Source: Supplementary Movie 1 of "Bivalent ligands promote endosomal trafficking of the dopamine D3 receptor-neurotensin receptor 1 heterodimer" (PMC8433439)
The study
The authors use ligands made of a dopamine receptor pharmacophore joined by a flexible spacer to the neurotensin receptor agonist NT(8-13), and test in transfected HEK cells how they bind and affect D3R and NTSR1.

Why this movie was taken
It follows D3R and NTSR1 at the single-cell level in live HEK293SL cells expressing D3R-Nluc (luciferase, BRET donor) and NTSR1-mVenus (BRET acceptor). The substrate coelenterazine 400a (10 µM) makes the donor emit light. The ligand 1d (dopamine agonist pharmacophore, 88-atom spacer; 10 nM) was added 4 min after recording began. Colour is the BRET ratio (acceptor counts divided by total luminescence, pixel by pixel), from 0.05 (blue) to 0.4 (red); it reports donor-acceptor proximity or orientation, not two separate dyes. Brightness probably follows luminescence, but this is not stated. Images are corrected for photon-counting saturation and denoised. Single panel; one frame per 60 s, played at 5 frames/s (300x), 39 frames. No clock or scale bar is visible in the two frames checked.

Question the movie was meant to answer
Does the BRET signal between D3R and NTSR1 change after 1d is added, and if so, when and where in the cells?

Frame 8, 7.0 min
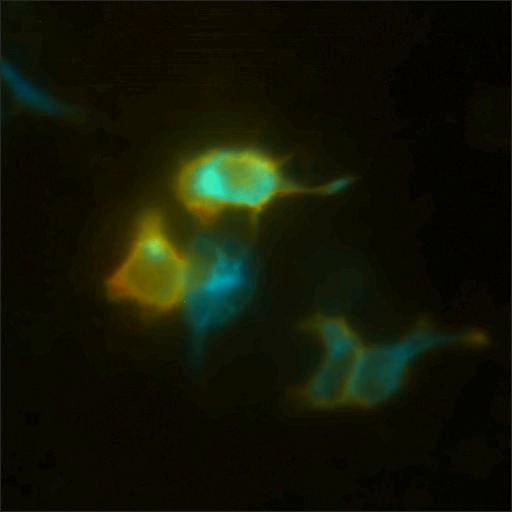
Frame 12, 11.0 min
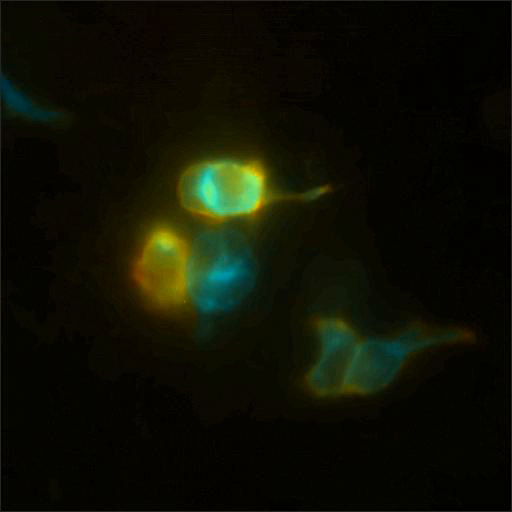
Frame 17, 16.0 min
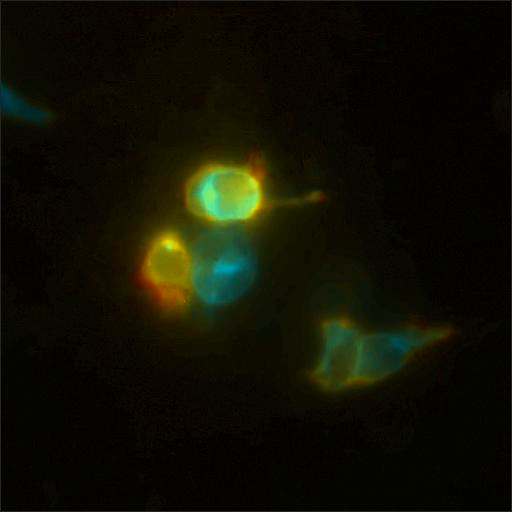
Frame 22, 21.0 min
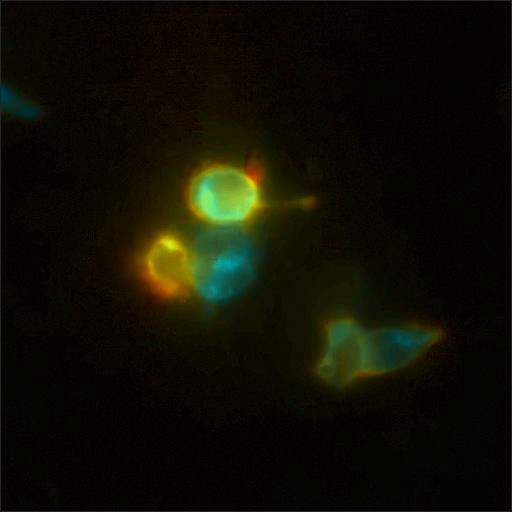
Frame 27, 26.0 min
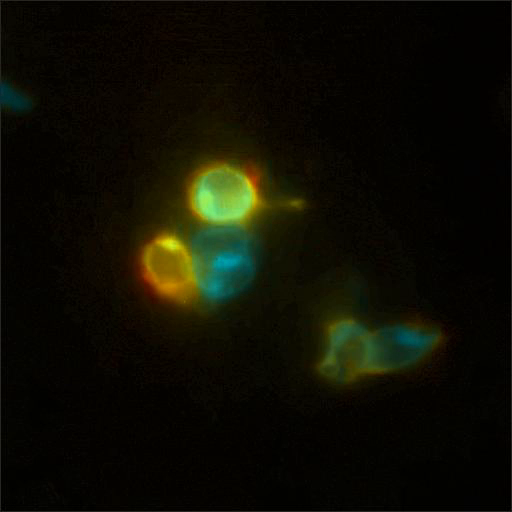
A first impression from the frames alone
Perinuclear pools gain BRET late, and at different times in two cells. Seen: the area over the upper cell's nucleus rises visibly by about 7 to 8 min, while the sharp crescent beside it stays low until after 11 min, gains until about 19 min, and nearly merges with the cytoplasm by 26 to 38 min. The compact bright cap in the lower-left cell also goes from intermediate to higher ratio, mostly by about 13 min. Inference: receptor pairs may reach a juxtanuclear recycling compartment after forming at the surface, with D3R possibly carried along by NTSR1 through the bridge. Otherwise bridged membrane may come to lie over an unchanged ER/Golgi pool as each cell rounds. The cap stays compact and bright, which makes simple dilution by overlying membrane less obvious there. The delay is the informative part; its cause is unknown.

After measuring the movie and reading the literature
Inner receptor pools redden as cells round up
In two rounding cells, bright receptor stores beside the nucleus slowly gain energy-transfer signal after the drug. A picture-wide jump at drug addition and light from surface membrane closing in on the stores probably explain most of it, but the movie cannot settle how much is real receptor movement.

The movie asks where in the cell D3R and NTSR1 come closer after ligand 1d. Two bright stores beside the nucleus seemed to gain BRET late and at different times, possibly because bridged receptor pairs reach a recycling compartment.

What could not be tested comes first. There is one movie, with no compartment marker, no separate donor and acceptor counts and no cells kept flat. The identity of the stores and the cause of their change are therefore inference.

The colour change is there in 2 of 4 tracked bright patches. The upper crescent rises from 0.197 to 0.216 at 11 min, 0.229 at 18 min and 0.234 at the end; the lower-left cap rises from 0.227 to 0.261 at 12 min and 0.265 at the end. The patch in the low-BRET cell falls, and the one in the right cell ends no higher than a field-wide step would give. The delay is less clean than described: about half of each rise is present at frame 5, when drug was added, then partly reverses. That step occurs in 6 of 6 regions, including empty background.

The later climb accompanies rounding. The distance from pool to cell edge shrinks as the ratio climbs, Spearman -0.95 for the crescent and -0.79 for the cap over frames 6-20, though both simply trend with time. In a widefield image, high-BRET membrane light adds to a store's light. Subtracting nuclear-side light, the crescent's own ratio did not rise through frame 17 (0.170 to 0.139), and a store of fixed ratio predicts its late value, 0.231 against 0.234. The test detects an imposed gain of 0.03.

Other measurements go against this. With a ring around the pool as reference, both pools gain: crescent 0.169 to 0.201, cap 0.193 to 0.243. The cap also exceeds its fixed-store prediction by 0.010 to 0.021 in every later window. The ring takes in halo outside the shrinking cell, so it may leave rim light unsubtracted, but that is inference. Mixing would need rim light to make up about half of each pool's late signal.

The paper shows by population assays that 1d takes D3R to endosomes with NTSR1. It does not analyse these stores, and it concedes that shape may influence BRET. A ratio corrects for the amount of light, not for two compartments sharing a pixel.

Verdict: a visible change in two cells, most likely mixing plus a field-wide step (about 60%). Traffic of intact pairs is possible (about 20%) and undecided by this movie.

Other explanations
1. Bridged D3R-NTSR1 reaching a juxtanuclear recycling compartment: about 20%. For: both pools gain with the ring reference and the cap exceeds prediction with either reference; 1d moves D3R to FYVE endosomes in co-expressing cells, needing beta-arrestin. Against: crescent shows no own gain through frame 17 with the nuclear reference; no marker; no gain in two other patches, though those cells may carry little acceptor.

2. Field-wide step alone: real in 6 of 6 regions, accounts for roughly a quarter to a half of each pool's total rise if it persists (0.009-0.020 of 0.037-0.038), but not the later climb. Cause undetermined: light level changing between alternating total and acceptor integrations, added fluid, scattered cell light, or a very fast true response. As sole cause about 5%.

3. Change in donor or acceptor content of the pool (donor leaving, acceptor arriving unpaired): about 10%; needs separate counts.

4. Ligand acting on pairs already inside the pool: about 5%; a peptide conjugate is not expected to enter within minutes (inference).

5. The different timing of the two cells: n = 2, and each follows its own shape change, so timing does not choose between these.

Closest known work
Nearest: PMC8433439 (source, opened). Same: receptors, ligand, movie, and D3R carried to endosomes by NTSR1 with 1d, in populations. Left as new: only whether the donor-acceptor pair is still close in a juxtanuclear pool in single cells, and when; this movie does not establish it.
PMC3043075 (opened at passages): BRET between beta2-adrenergic receptors falls on internalization; same question, opposite outcome, another receptor.
PMC4942582 (opened at passages): BRET imaging with compartment-marker acceptors, the kind of test missing here.
PMC4908377 (opened at passages): single-cell Nluc BRET imaging; proposes simultaneous donor and acceptor collection.
PMC9504244 (opened at passages): agonist-induced HEK293 rounding through RhoA-ROCK; no BRET.
PMC9745132 (opened at passages): NTSR1-Venus endocytosis; internal punctate receptor before agonist.
PMC4763298 (abstract only): NTSR1 reaches early endosomes, then recycles.

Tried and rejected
Clipping: none at sampled frames. Long rolling average as source of the delay: background noise correlation 0.13 at lag 1, about 0.01 from lag 2, so not seen, though denoising and compression limit this. Gamma 0.5, 1 and 2: crescent excess with nuclear reference does not rise through frame 17 at any, but 0.5 is too noisy to use. 200 random reference patches on the nuclear or body side. Ring reference: reverses the outcome, reported as contrary. Absolute counts are not recoverable; each frame's maximum is about 235-250, suggesting per-frame scaling. Crescent tracking jumps in frames 5-7; the cap's edge distance at frame 1 (35 px) does not fit the later series and was not used. My first claim of 80% for mixing was lowered after a check.

